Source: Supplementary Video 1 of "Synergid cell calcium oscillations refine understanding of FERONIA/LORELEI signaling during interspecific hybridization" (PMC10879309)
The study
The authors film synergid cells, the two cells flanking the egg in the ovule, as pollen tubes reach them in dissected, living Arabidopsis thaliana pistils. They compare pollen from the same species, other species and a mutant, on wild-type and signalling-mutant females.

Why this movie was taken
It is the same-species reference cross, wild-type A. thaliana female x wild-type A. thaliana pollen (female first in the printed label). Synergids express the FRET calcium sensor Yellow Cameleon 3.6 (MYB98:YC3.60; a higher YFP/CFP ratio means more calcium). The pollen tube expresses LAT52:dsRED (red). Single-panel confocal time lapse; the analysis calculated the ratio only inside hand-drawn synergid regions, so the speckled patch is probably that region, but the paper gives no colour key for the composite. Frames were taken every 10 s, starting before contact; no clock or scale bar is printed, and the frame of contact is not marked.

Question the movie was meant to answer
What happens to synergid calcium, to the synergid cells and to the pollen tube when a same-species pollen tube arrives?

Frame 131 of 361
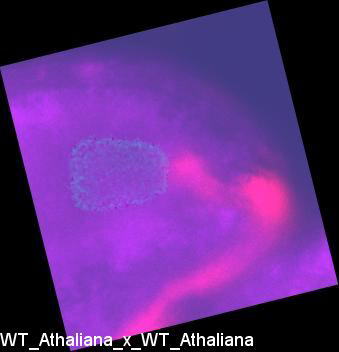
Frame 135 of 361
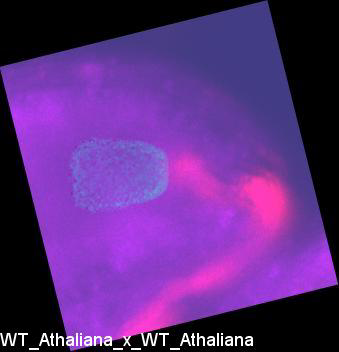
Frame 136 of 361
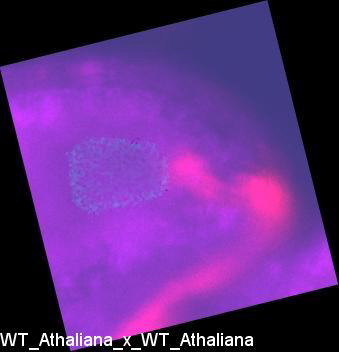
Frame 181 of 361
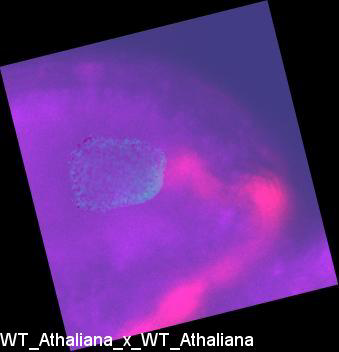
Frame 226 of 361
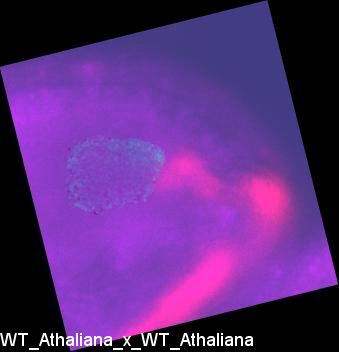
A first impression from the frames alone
A probable second pollen tube reaches the micropyle before the first bursts, then stalls there while its end brightens. Frames: a rounded dsRED-rich front enters the field from about 20 min. It leaves the first tube's path and takes a tighter curve, and faint dsRED reaches the region beside the micropyle by 43-45 min. When the first tube empties near 47 min this one stays filled. For the remaining 14 min its rounded end brightens but hardly advances. Known: synergids attract tubes until reception and fertilisation establish a block. Inference: attraction was still active during reception of the first tube, and the second tube was held at the entrance. It slowed before discharge, so a block triggered only by fertilisation would not explain the first slowing. Crowding by the first tube, local repulsion between tubes, or a signal from the already engaged synergids are alternatives. Growth out of the focal plane could also look like a stall.

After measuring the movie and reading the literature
Second pollen tube reaches an already engaged ovule
In one filmed ovule, while the first pollen tube was still being received, a second one grew along the same route and came close to the ovule's opening; it did not empty when the first burst, and afterwards its visible front crept forward slowly rather than stopping.

An Arabidopsis ovule normally receives one pollen tube. This movie, the reference same-species cross, contains two (1 ovule, 1 burst). The first has its tip beside the synergids from the first frames. From about 20 min a second rounded, red-filled front grows up from the lower edge along the first tube's track, then cuts inside it on a tighter curve. Ovule texture moves by less than a pixel, so this is not drift.

The first tube's burst tests separateness. Within two frames its bend loses practically all its red (105 to 1), while the second tube's elbow and end do not change. The difference image shows loss along the outer path only. The second tube's shank does dip about 10 units and recover, and the overlapped part of the first tube's shank does not visibly empty, but a branch of the first tube remains very unlikely.

The timing claim is partly right. Red from the second tube reaches the area beside the micropyle about 3-4.5 min before the burst. The first reader's stall is overstated. Until about frame 270 the front moves at roughly 0.8-1.2 px per frame without a clear stop. It slows around the burst, then its visible front creeps on at about half speed or less until at least frames 330-340. These late speeds are rough: crossing times depend on threshold and are not in order along the path. The end brightens nearly threefold against a falling background. In one plane, filling, widening and a tip rising into focus look alike. So the argument that a fertilisation-triggered block cannot explain the first slowing has little to stand on.

The paper does not mention a second tube. Its Fig. 2F wild-type trace very probably comes from this movie. Supplementary Fig. 1A could not be seen. None of five other movies helps: 0 of 5 shows a clear second tube, one is ambiguous, one has no pollen marker, and no first-tube burst was seen in any.

The biology is mostly known. In wild-type pistils 10 of 10 two-tube ovules drew the second tube within 45 min of the first (PMC11169409). What is new here is one ovule followed close up across a filmed discharge. Crowding, normal slowing at contact and growth out of focus are enough to explain the slowing; a specific stop signal was not tested.

One lead remains. After about 7 quiet minutes the surviving synergid shows three calcium transients as the second front nears, two of them stronger at the micropylar end and one nearly uniform. Without ovules lacking a second tube this may be coincidence. The ten wild-type recordings behind Supplementary Fig. 1A could decide: are late transients confined to two-tube ovules?

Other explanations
For identity of the structure: 1) branch or dense stretch of the first tube, about 4%. Against: later arrival, other path, signal kept while the first tube's bend loses nearly all of its own within 20 s. For: the tracks overlap near the lower edge, the shank dips about 10 units at the burst and recovers, and the first tube's own overlapped shank does not visibly empty. 2) Drift or display scaling, <2%.
For the slowing (rough shares): 3) crowding by the first tube or normal slowing at contact, about 45%. For: the first tube's own tip advanced only about 20-25 px in frames 11-221. 4) Growth out of the focal plane, about 30%. For: the distal part is dimmer (40-50 against 70-80) and brightens in place; cannot be excluded. 5) A specific halt signal from engaged or fertilised synergids (FER/LRE, nitric oxide, loss of attractant), about 20%. For: the slowing falls around the burst. Against: no complete halt, one ovule, no comparison.
For the brightening: filling, tip widening or entry into focus are not separable; red spilled from the first tube may add, about 10%. Against it: the rise starts before the burst. For it: spilled red does re-enter the bend at frames 307-312.

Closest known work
Nearest paper opened: PMC11169409, two-photon imaging in living Arabidopsis pistils. Wild-type ovules sometimes attract a second tube, all 10 such cases within 45 min of the first starting on the funiculus; the block is not strict in that window. Same: wild type, live, second tube attracted soon after the first. Differs: timed on the funiculus, not by the tip near the micropyle relative to a filmed burst, and no synergid calcium. What is left as new: only that one ovule's second tube is followed close to the micropyle across the first tube's discharge. That paper also cites about 1% polytubey in wild type and that most gcs1 tubes follow the first tube's route.
Abstracts only, not opened: PMC11377618 JAGGER (mutants draw extra tubes); PMC10421590 ECS1/ECS2 and PMC11953305 persistent-synergid death (later blocks); PMC6468697 (a second tube can rescue failed fertilisation).
PMC10879309 (source, opened): does not mention a second tube.

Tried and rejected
Drift as the cause of front motion: rejected. Same tube or branch: made very unlikely by the burst test. 'Stalls': narrowed to slow creep of the visible front, from half-rise maps and extended-path kymographs. 'Slowed before discharge': not supported except weakly in the last 2 min. Fixed absolute thresholds were unusable past the elbow because the distal tube is dim, and the first tube's tip fills the last path positions. Refilling of the emptied bend at frames 307-320 was seen but not pursued.

